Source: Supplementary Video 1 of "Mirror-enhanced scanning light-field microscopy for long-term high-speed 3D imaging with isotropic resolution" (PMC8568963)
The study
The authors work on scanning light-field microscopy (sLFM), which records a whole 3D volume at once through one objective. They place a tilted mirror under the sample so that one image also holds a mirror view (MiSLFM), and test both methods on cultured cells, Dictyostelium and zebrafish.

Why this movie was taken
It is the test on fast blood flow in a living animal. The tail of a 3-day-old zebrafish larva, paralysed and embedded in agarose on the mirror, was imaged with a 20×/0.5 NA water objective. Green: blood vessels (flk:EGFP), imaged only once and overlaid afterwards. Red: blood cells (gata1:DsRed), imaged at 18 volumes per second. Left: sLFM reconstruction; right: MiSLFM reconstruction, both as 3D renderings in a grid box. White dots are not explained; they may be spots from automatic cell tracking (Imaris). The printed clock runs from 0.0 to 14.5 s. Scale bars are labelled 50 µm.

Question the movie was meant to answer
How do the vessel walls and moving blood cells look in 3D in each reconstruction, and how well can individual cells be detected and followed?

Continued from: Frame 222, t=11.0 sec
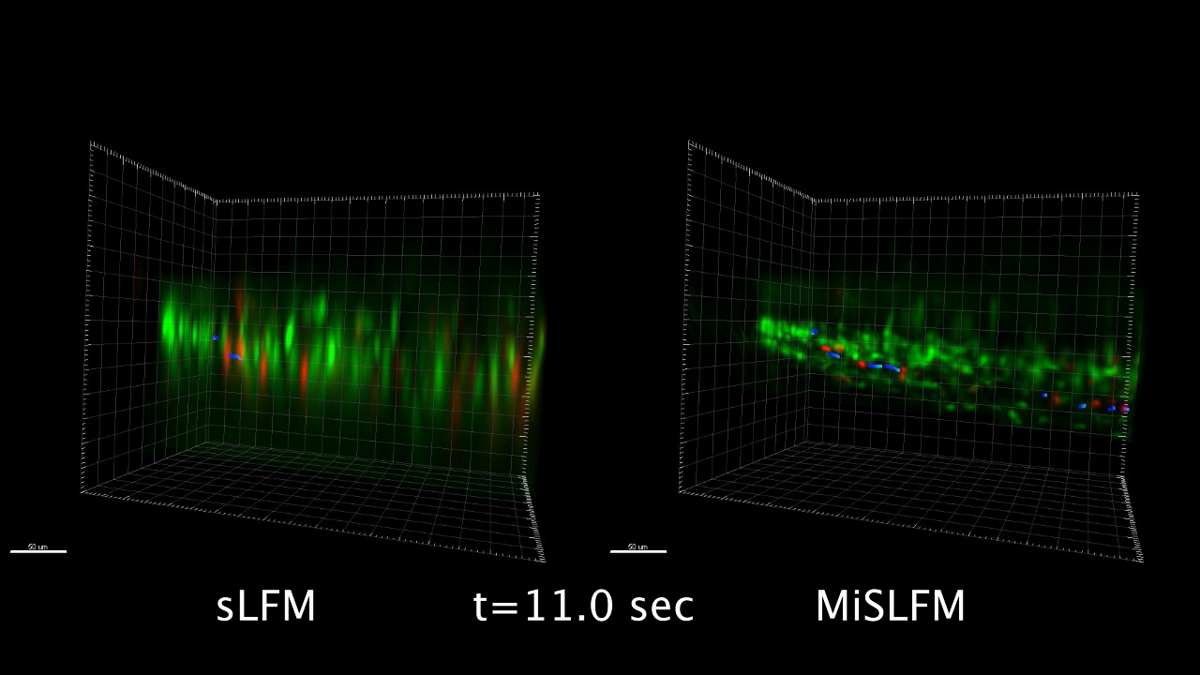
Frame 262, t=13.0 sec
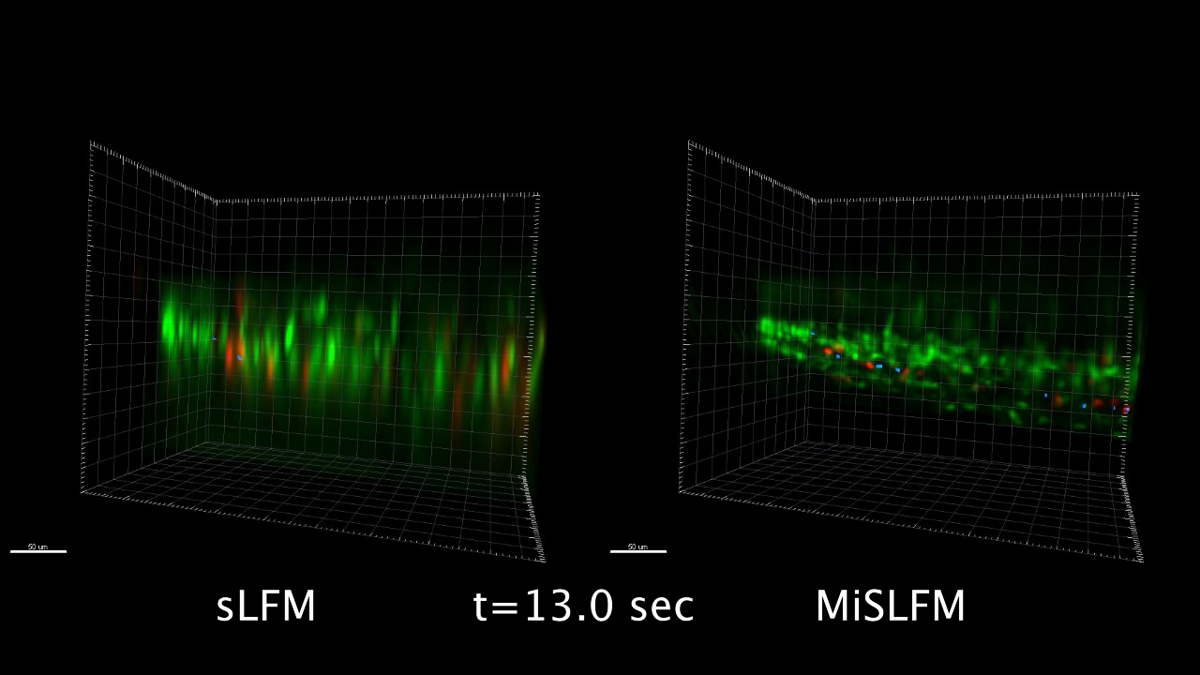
The returning cells still travel at different speeds along the same path. The second cell advances about 6 µm in even steps and in sLFM begins to overlap an EGFP column, while the inner cell, in the stretch where the outer cell also slowed, moves only 2-3 µm, so their gap closes by about 4 µm. A plug would probably hold up the cell ahead or behind, but the outer cell has moved on and the second is not slowed, so a local change in vessel width or direction is more likely. The inner cell's dimming is mostly in sLFM; in MiSLFM it stays bright and compact, so it has not left. The first cell creeps about 2 µm, reaches the place where the second cell began, and largely merges with the fixed patch in sLFM. Its arrival there supports one shared return path.

In the upper vessel, the far-edge cell travels another 8 µm or so toward the near end in both reconstructions, brightening as it crosses an EGFP column, and a second cell follows it. At about 4 µm/s by the clock, neither stream has the speed expected of a normal artery, although the route fits artery and vein.

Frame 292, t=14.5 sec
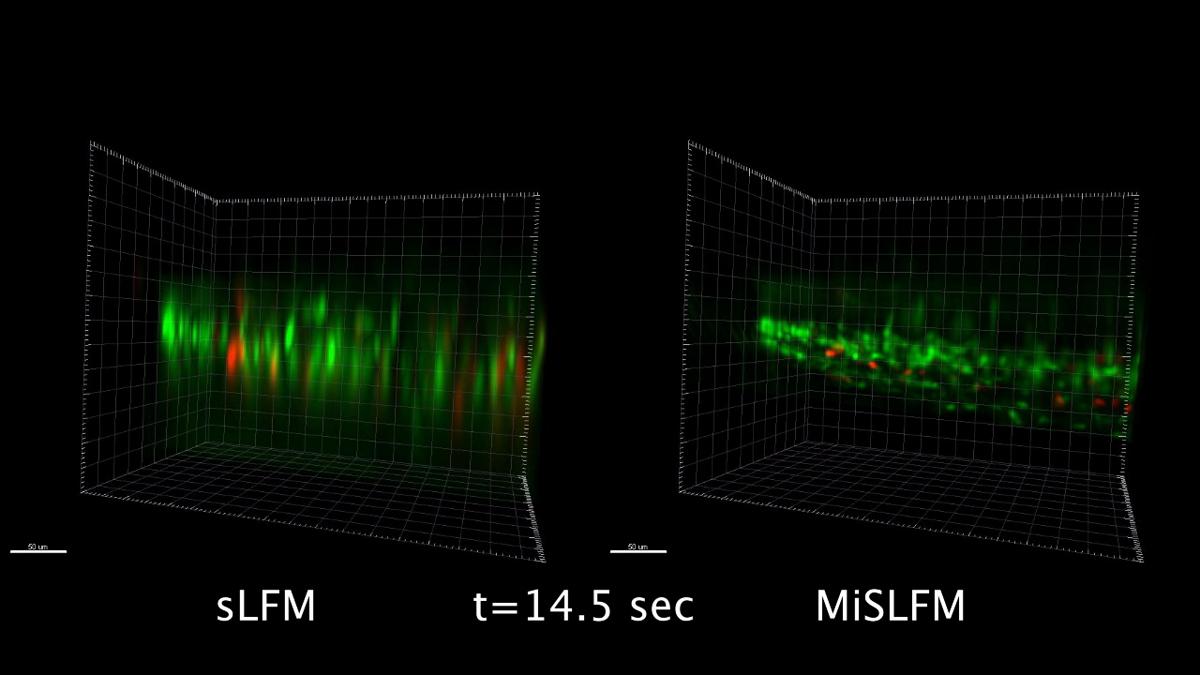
Slow transport continues in both directions to the end of the movie, and a new blood cell reaches the bend. In both reconstructions a dim DsRed cell arrives along the upper path at the near end, almost where the first cell turned. A second cell taking the same route supports a fixed vascular loop instead of one cell's chance reversal.

In the return path, the second cell advances another 3 µm and in sLFM overlaps EGFP more fully, so it is probably level with a stretch of endothelium smeared in depth. The first cell creeps about 2 µm and in sLFM seems to brighten as it merges with the fixed patch. The inner cell moves about 2 µm; its sLFM column dims, but it stays distinct in MiSLFM, so it is still travelling slowly. At the far edge, the upper cell shifts about 5 µm toward the bend in both reconstructions, with another behind it.

The frozen trails vanish by 14.0 s while compact DsRed cells remain, so this is the end of the track display, not a loss of blood cells. The upper vessel is probably the caudal artery and the lower the caudal vein, though nothing marks them independently, and half-second steps leave the heartbeat untested.

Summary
In the larval tail, the dorsal aorta carries blood tailward and loops into the caudal vein (PMC10706262, PMC7518251). This movie shows slow transport of gata1:DsRed blood cells past a fixed flk:EGFP endothelial map, in two opposite streams.

In MiSLFM, cells in the upper part of the band move toward the near end throughout, at about 3-5 µm/s by the clock, and cells in the lower part move away at about 1-5 µm/s. The uppermost cell joins the two: it slows by 3.0 s, turns downward by 5.0 s and travels away with the lower stream by 7.0 s. Another cell reaches the same bend by 14.5 s. The second cell travels about 40 µm in all, averaging roughly 3 µm/s. The inner cell slows after 9.0 s, where the outer cell slowed earlier. Both reconstructions show the opposite motion.

The aorta turning into the caudal vein near the tail's caudal end is my best explanation, which would make the upper vessel arterial and the lower venous. No independent marker confirms this. No fast stream appears, but half-second steps could hide one.

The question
Largely answered for appearance, partly for tracking. In MiSLFM the endothelium forms a thin, layered band with compact blood cells, and the two streams lie at different levels. In sLFM both markers stretch into depth columns that hide lumens and merge neighbours, though brighter cells can still be followed along the tail. Assuming dots are detections, MiSLFM marks seven cells at 0.0 s and eight at 0.5 s, against two in sLFM, and the two shared cells move similarly in both.

Detection remains incomplete: many moving DsRed cells, including most of the upper stream, lack dots, and one dim cell's dot drops out at 2.0 s although its DsRed persists. Dots end after 4.0 s. Tracking accuracy, heartbeat and wall motion are untested.

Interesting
1. Cells average only a few µm/s, against aortic peaks of 1.5-2.5 mm/s in younger embryos, the lower value under anaesthetic (PMC1955438). If the displayed volumes are consecutive ones shown about nine times slowed, the speeds would be roughly 10-45 µm/s, still slow. Flow could fade near the end of the loop or be weakened by paralysis or mounting. The slow displayed motion is clear; its cause is uncertain. Analyse every recorded volume with true time stamps, record heart rate, and compare mounting conditions.

2. One cell makes a U-turn from the upper path into the lower, and a second follows it to the bend. I am confident of the path, less so of the vessel names. Arterial and venous reporters with simultaneous vessel imaging would settle them. The slowing of two cells at one place suggests a local widening, branch or bend; a plasma tracer would test this.

3. A bright DsRed patch and a fainter column above it stay fixed while neighbours move. They could be a lodged blood cell or haematopoietic progenitor, autofluorescence, or a reconstruction artefact. MiSLFM shows the patch as compact and the column as only a faint haze above it. Test with DsRed-negative siblings, confocal imaging and a progenitor marker.

